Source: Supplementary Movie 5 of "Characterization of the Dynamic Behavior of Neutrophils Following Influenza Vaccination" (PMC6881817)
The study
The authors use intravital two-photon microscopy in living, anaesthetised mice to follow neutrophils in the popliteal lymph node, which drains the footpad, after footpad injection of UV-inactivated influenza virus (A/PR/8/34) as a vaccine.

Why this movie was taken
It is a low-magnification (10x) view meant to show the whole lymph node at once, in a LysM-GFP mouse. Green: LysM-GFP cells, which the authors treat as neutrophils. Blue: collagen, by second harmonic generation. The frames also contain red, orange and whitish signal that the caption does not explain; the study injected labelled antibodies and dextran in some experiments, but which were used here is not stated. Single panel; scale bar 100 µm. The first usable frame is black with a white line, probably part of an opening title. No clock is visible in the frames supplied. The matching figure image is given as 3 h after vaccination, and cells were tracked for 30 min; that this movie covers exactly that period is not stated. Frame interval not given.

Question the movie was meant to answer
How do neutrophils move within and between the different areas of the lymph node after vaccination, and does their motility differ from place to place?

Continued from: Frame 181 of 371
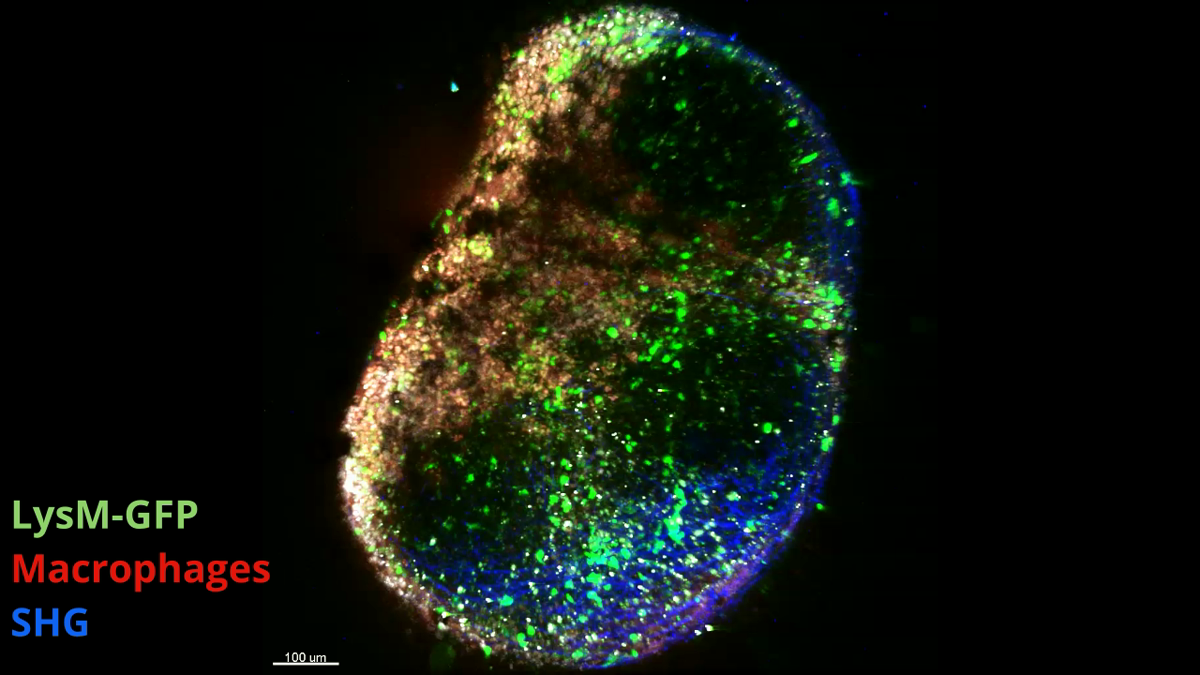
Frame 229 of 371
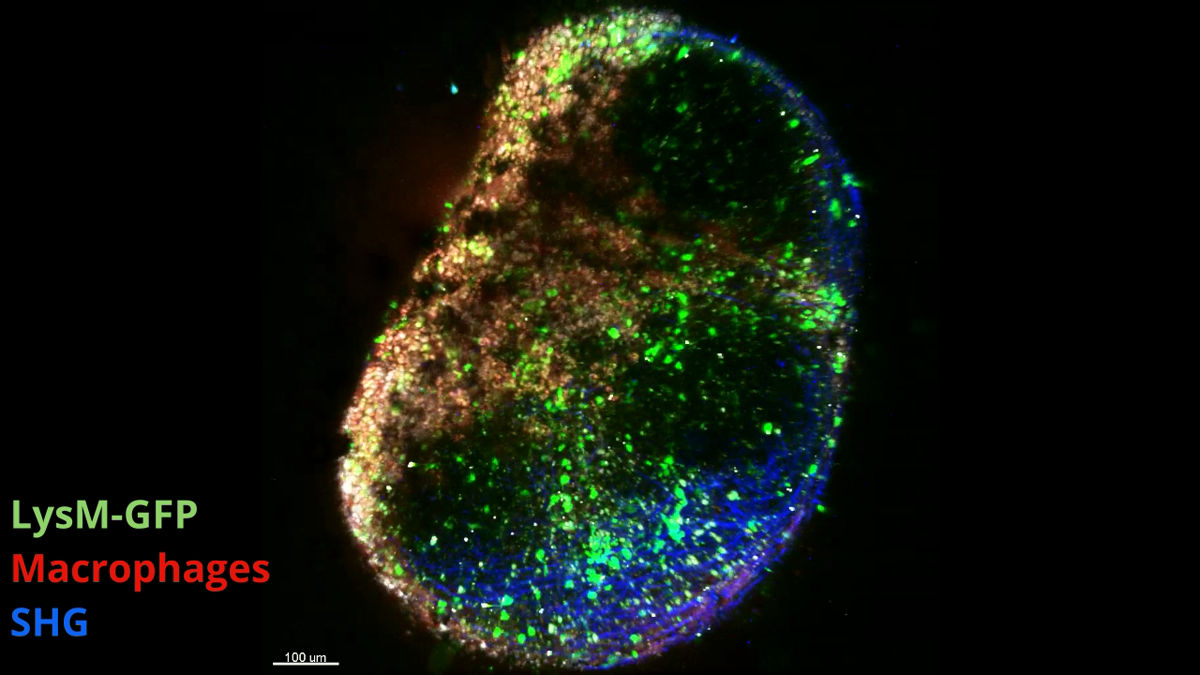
The LysM-GFP population is already split into a large anchored fraction and a smaller crawling one. One elongated cell leaves the edge of the macrophage zone and moves about 80 µm into the column of mixed cells that runs toward the collagen-rich area, stretching and bending as it goes. A second travels about 40 µm along the inside of the collagen capsule. A third detaches late from two stationary cells beside the macrophage-lined lower rim and heads toward the collagen. Changing outline with steady displacement is what amoeboid neutrophil migration predicts, and the capsule shifts by only a few micrometres, so drift does not explain it.

The elongated cluster and neighbouring group in the collagen-rich area, the chain at the edge of the macrophage zone and an isolated cell near the capsule all persist in place. The clusters neither grow nor disperse, which gives no support to active swarming. Adhesion could hold neutrophils there, but resident LysM-GFP macrophages are also likely. The small dim GFP bodies in the upper macrophage-poor area hold their positions too, so they are not a hidden mobile population.

The whitish spots behave differently: many disappear early, which does not establish neutrophil exit.

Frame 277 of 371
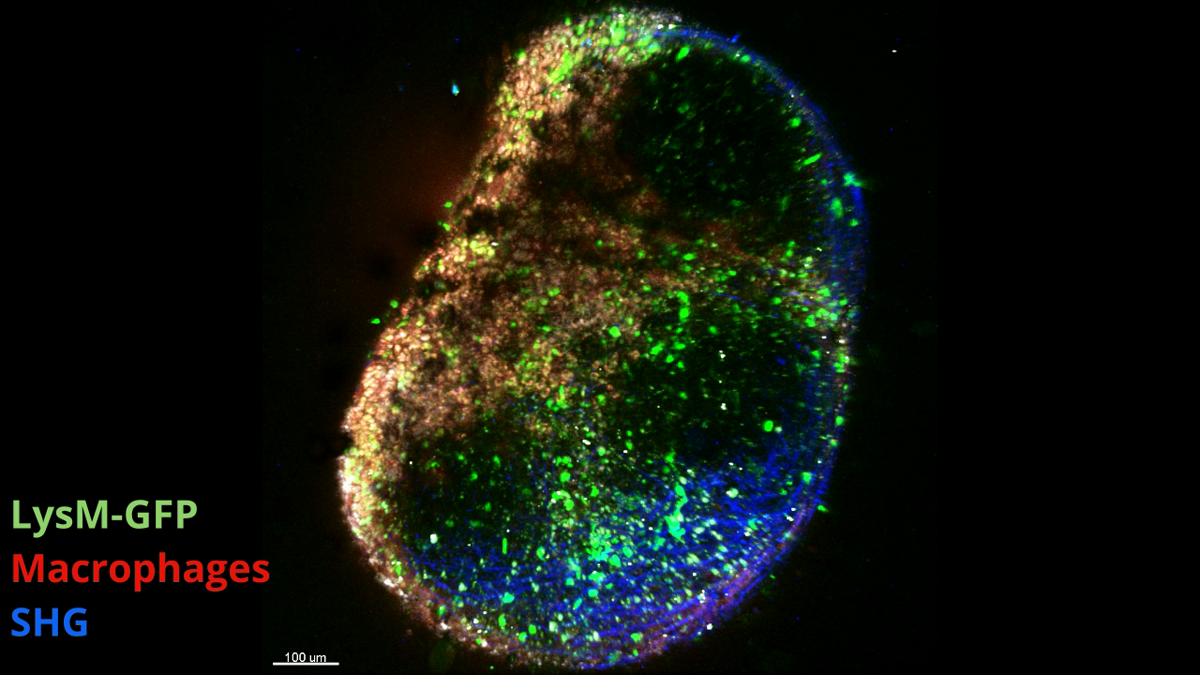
A LysM-GFP cell crawls from the macrophage-lined lower rim deep into the collagen-rich area, so at least one cell visibly relocates between regions. It meets a fixed bright cell, merges with its outline, then a cell of similar size emerges on the far side and continues as a stretched rod toward the lower macrophage-poor area, about 100 µm in all. It is probably the same neutrophil, since the fixed cell keeps its size and place. By contrast the cell moving along the inner face of the capsule slows and stops, and another compact cell appears beneath the capsule beside the lower macrophage-poor area and begins moving toward the interfollicular-like band.

The dense group where that band meets the capsule loses about half the bright area of its capsule-side part partway through the interval. Those bodies mostly fade where they lie, and no outward stream is seen, while the deeper part of the group and the collagen-area clusters keep their area. Loss into another depth or local dimming therefore fits better than cells crawling apart. A brief GFP flare across the node's middle lasts one time point and is probably an imaging change.

The whitish spots come and go, some with scan-line streaks and one outside the node, so bright particles or detector signal are likelier for at least some.

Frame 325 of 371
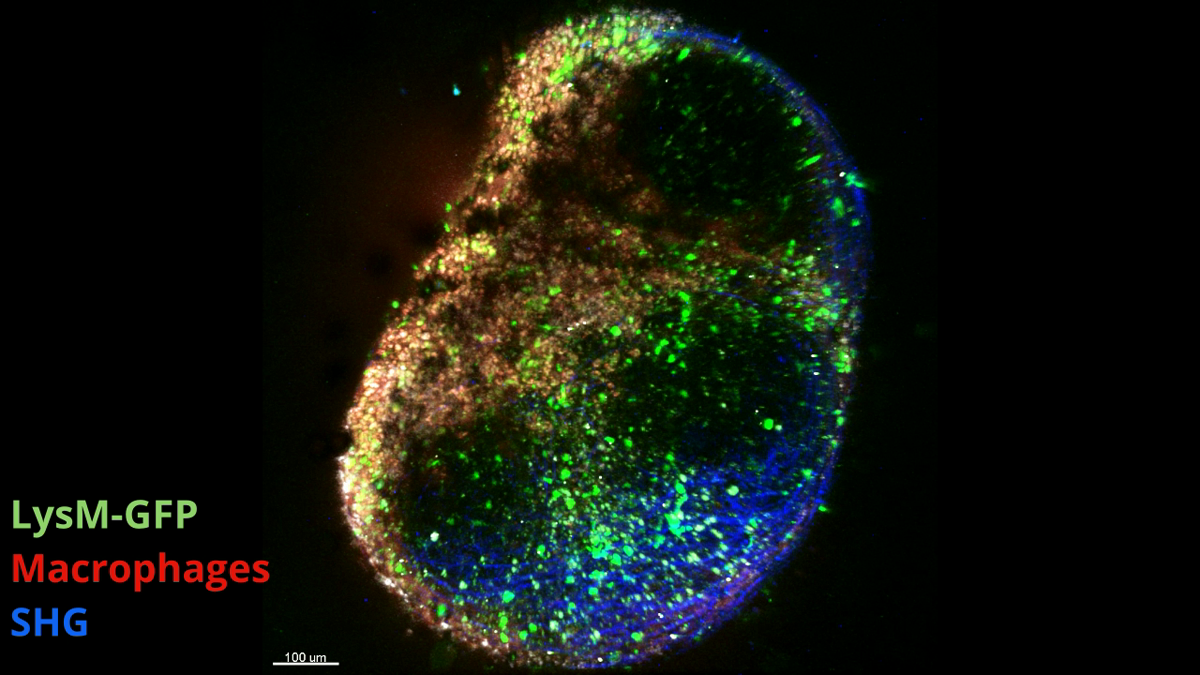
LysM-GFP cells now relocate in both directions. The stretched cell that had entered the collagen-rich area stops, turns and crawls back along nearly the same path for about 75 µm to the fixed bright cell it had passed. A reversal this clean suggests a preferred track, perhaps a fibre or vessel, or a weakening attractant, but neither is shown. Meanwhile the compact cell beneath the capsule crosses the edge of the lower macrophage-poor area and merges with the deeper part of the group at the capsular end of the interfollicular-like band, so a cell joins this site rather than leaving it. A nearby capsular group enlarges as another GFP body arrives beside it, which could be local recruitment but is too small to call a swarm.

The capsule-side part of the band group continues to dim slowly. The isolated cell in the lower macrophage-poor area keeps its rounded shape, with a smaller GFP body close beside it, and the chain bordering the macrophage zone and the elongated cluster among collagen also persist; these are probably adherent cells or resident LysM-GFP myeloid cells.

In the upper macrophage-poor area the GFP bodies, including those just beneath the capsule, stay where they were. Its border may exclude crawling neutrophils: in other work, neutrophils avoided crossing follicle borders [PMC4401519].

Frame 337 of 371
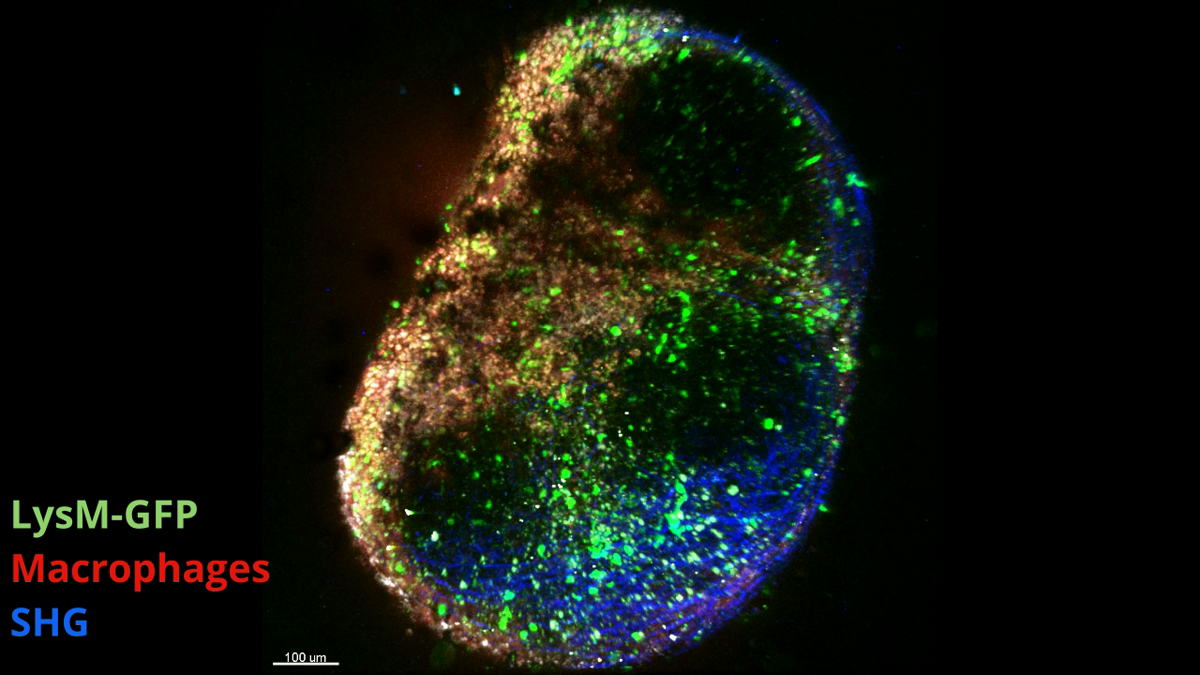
A small gathering forms beside the macrophage-lined lower rim, because the cell that had travelled into the collagen emerges on the rim side of the fixed bright cell and reaches GFP cells already there. A further cell, which had moved along the rim, comes into contact from the other side, so at least three LysM-GFP bodies now form a string about 45 µm long. Shared attraction could bring them together, as in an early swarm, but three crawling cells meeting on a common route would look the same, and macrophage damage is not shown.

The larger cells elsewhere stay where they are. The elongated cluster and the neighbouring group among the collagen, the chain bordering the macrophage zone and the isolated round cell all keep their positions. An elongated GFP body just beneath the upper capsule also stays put, so stretched shape alone does not show crawling; it could be a neutrophil held by adhesion, a resident macrophage lying along stroma, or two touching cells.

The whitish signal again turns over quickly: a short row at the macrophage-zone edge is gone, while a wedge-shaped spot appears in the lower-left macrophage-poor area. With no path linking them, this looks more like transient signal than migration.

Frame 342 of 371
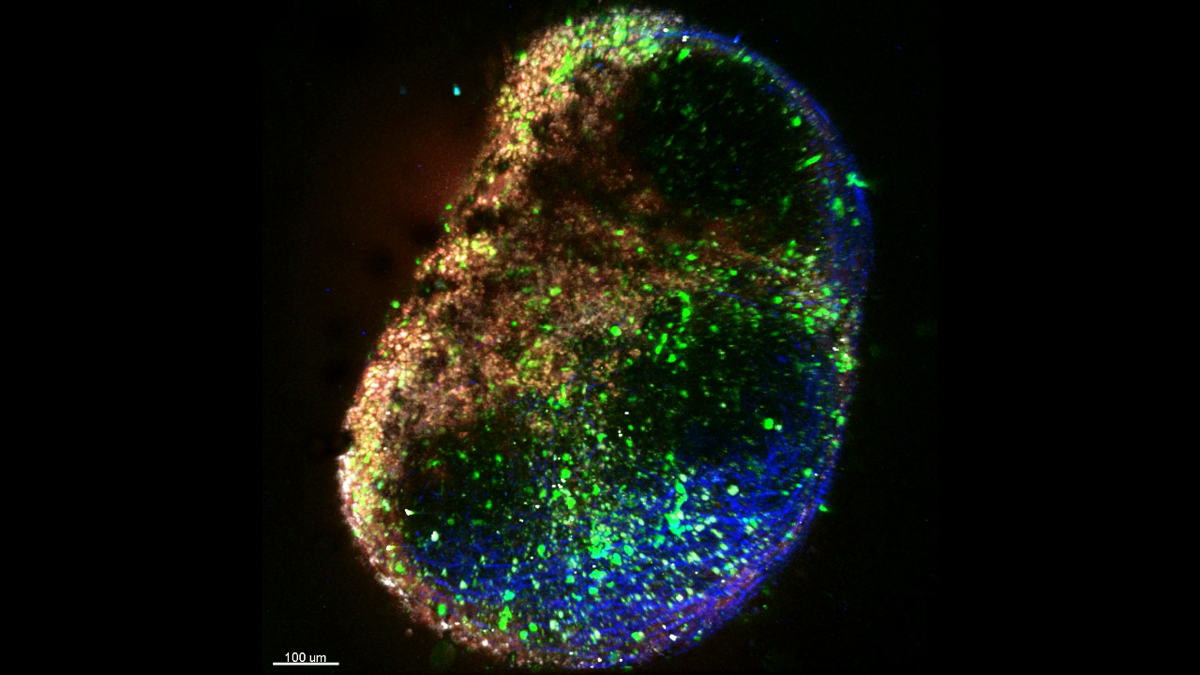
The lymph node shows no biological change here, and the stillness cannot be counted as neutrophil arrest. Every LysM-GFP body keeps the same place and outline, including the string of cells that had just gathered beside the lower rim. The whitish spots, which turned over quickly before, are also unchanged, and even isolated specks outside the node recur in the same positions. Living tissue imaged afresh would not repeat its background signal this exactly, so the movie is holding one time point; the image only dims slightly and the key has gone.

The biological reading therefore rests on the earlier tissue frames. They support a large anchored LysM-GFP fraction, some of which may be resident macrophages, and a smaller crawling fraction along the capsule, in the collagen-rich area, near the interfollicular-like band and at the edge of the macrophage zone. Individual cells could be followed between neighbouring areas, one of them out and back, whereas the GFP bodies in the upper macrophage-poor area did not travel. Whether the crawling cells are all neutrophils is likely but not shown by GFP alone.

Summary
The popliteal node filters footpad lymph, and macrophages in its sinuses and medulla capture the inactivated virus. In other work, these macrophages then release signals that recruit neutrophils from blood or lymph. No clock is shown, so timing is by frame; frames 4–178 are title only, and the tissue part holds 27 distinct images, each repeated for six frames.

At frame 181, LysM-GFP cells already occupied the capsule, the collagen-rich area, the macrophage zone (probably medulla) and a band resembling an interfollicular route. Fewer large, bright cells lay in the rounded macrophage-poor areas, probably follicles. Recruitment had therefore probably begun before imaging, although some GFP cells may be resident macrophages.

From 181 to 337, most larger bodies stayed in place, including the elongated cluster among collagen and the chain beside the macrophage zone, but a minority crawled. One moved about 80 µm out of the macrophage-zone edge (181–229), one about 60 µm along the capsule before stopping (to about 261), one from the lower rim into the collagen and back (219–337), and one about 70 µm into the band (261–303). The capsule-side part of the band group faded, mainly between 243 and 261. Frame 342 repeats the last time point, so its stillness is not cell arrest.

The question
This movie answers the question in part. LysM-GFP cells do relocate between neighbouring areas: between the macrophage-lined rim and the collagen-rich area in both directions, from the macrophage-zone edge into the adjoining column, and from beneath the capsule into the interfollicular-like band. No cell was seen to cross the whole node. Motility differs by place: crawling cells appeared at the capsule, in the collagen-rich area and near the band and macrophage zone, whereas bright and dim GFP bodies in the upper macrophage-poor area moved by no more than about 12 µm, part of it tissue drift. This fits work in which neutrophils avoided crossing follicle borders [PMC4401519]. The faster crawlers averaged about 11–12 µm per image; if the 27 images span 30 minutes, that is roughly 10 µm per minute, but the interval is not given. Only a few cells were followed closely, in projection, and GFP alone does not prove they are neutrophils.

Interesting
First, one cell left the lower rim, passed a fixed bright cell, went about 120 µm, turned near 279–285 and came back to join other GFP cells (219–337). It may follow a fibre or vessel, or a failing attractant. The route is clear, although its identity through the contact is inferred. Labelling vessels and Ly6G, with CXCR2 blockade, would test this.

Second, macrophage signal and LysM-GFP overlap across the probable medulla. Neutrophils could be touching or being engulfed by macrophages, or macrophages could express GFP themselves. The overlap is clear, but its meaning is uncertain at 10x. High-magnification imaging with Ly6G, and neutrophil depletion to see which GFP remains, would test this.

Third, the capsule-side part of the band group faded in place while a cell crawled into its deeper part and the collagen-area cluster persisted. Cells may have moved out of the imaged depth, or dimmed. Confidence is low, because it is one event with depth unchecked. Volumetric tracking, with and without integrin blockade, would test it.

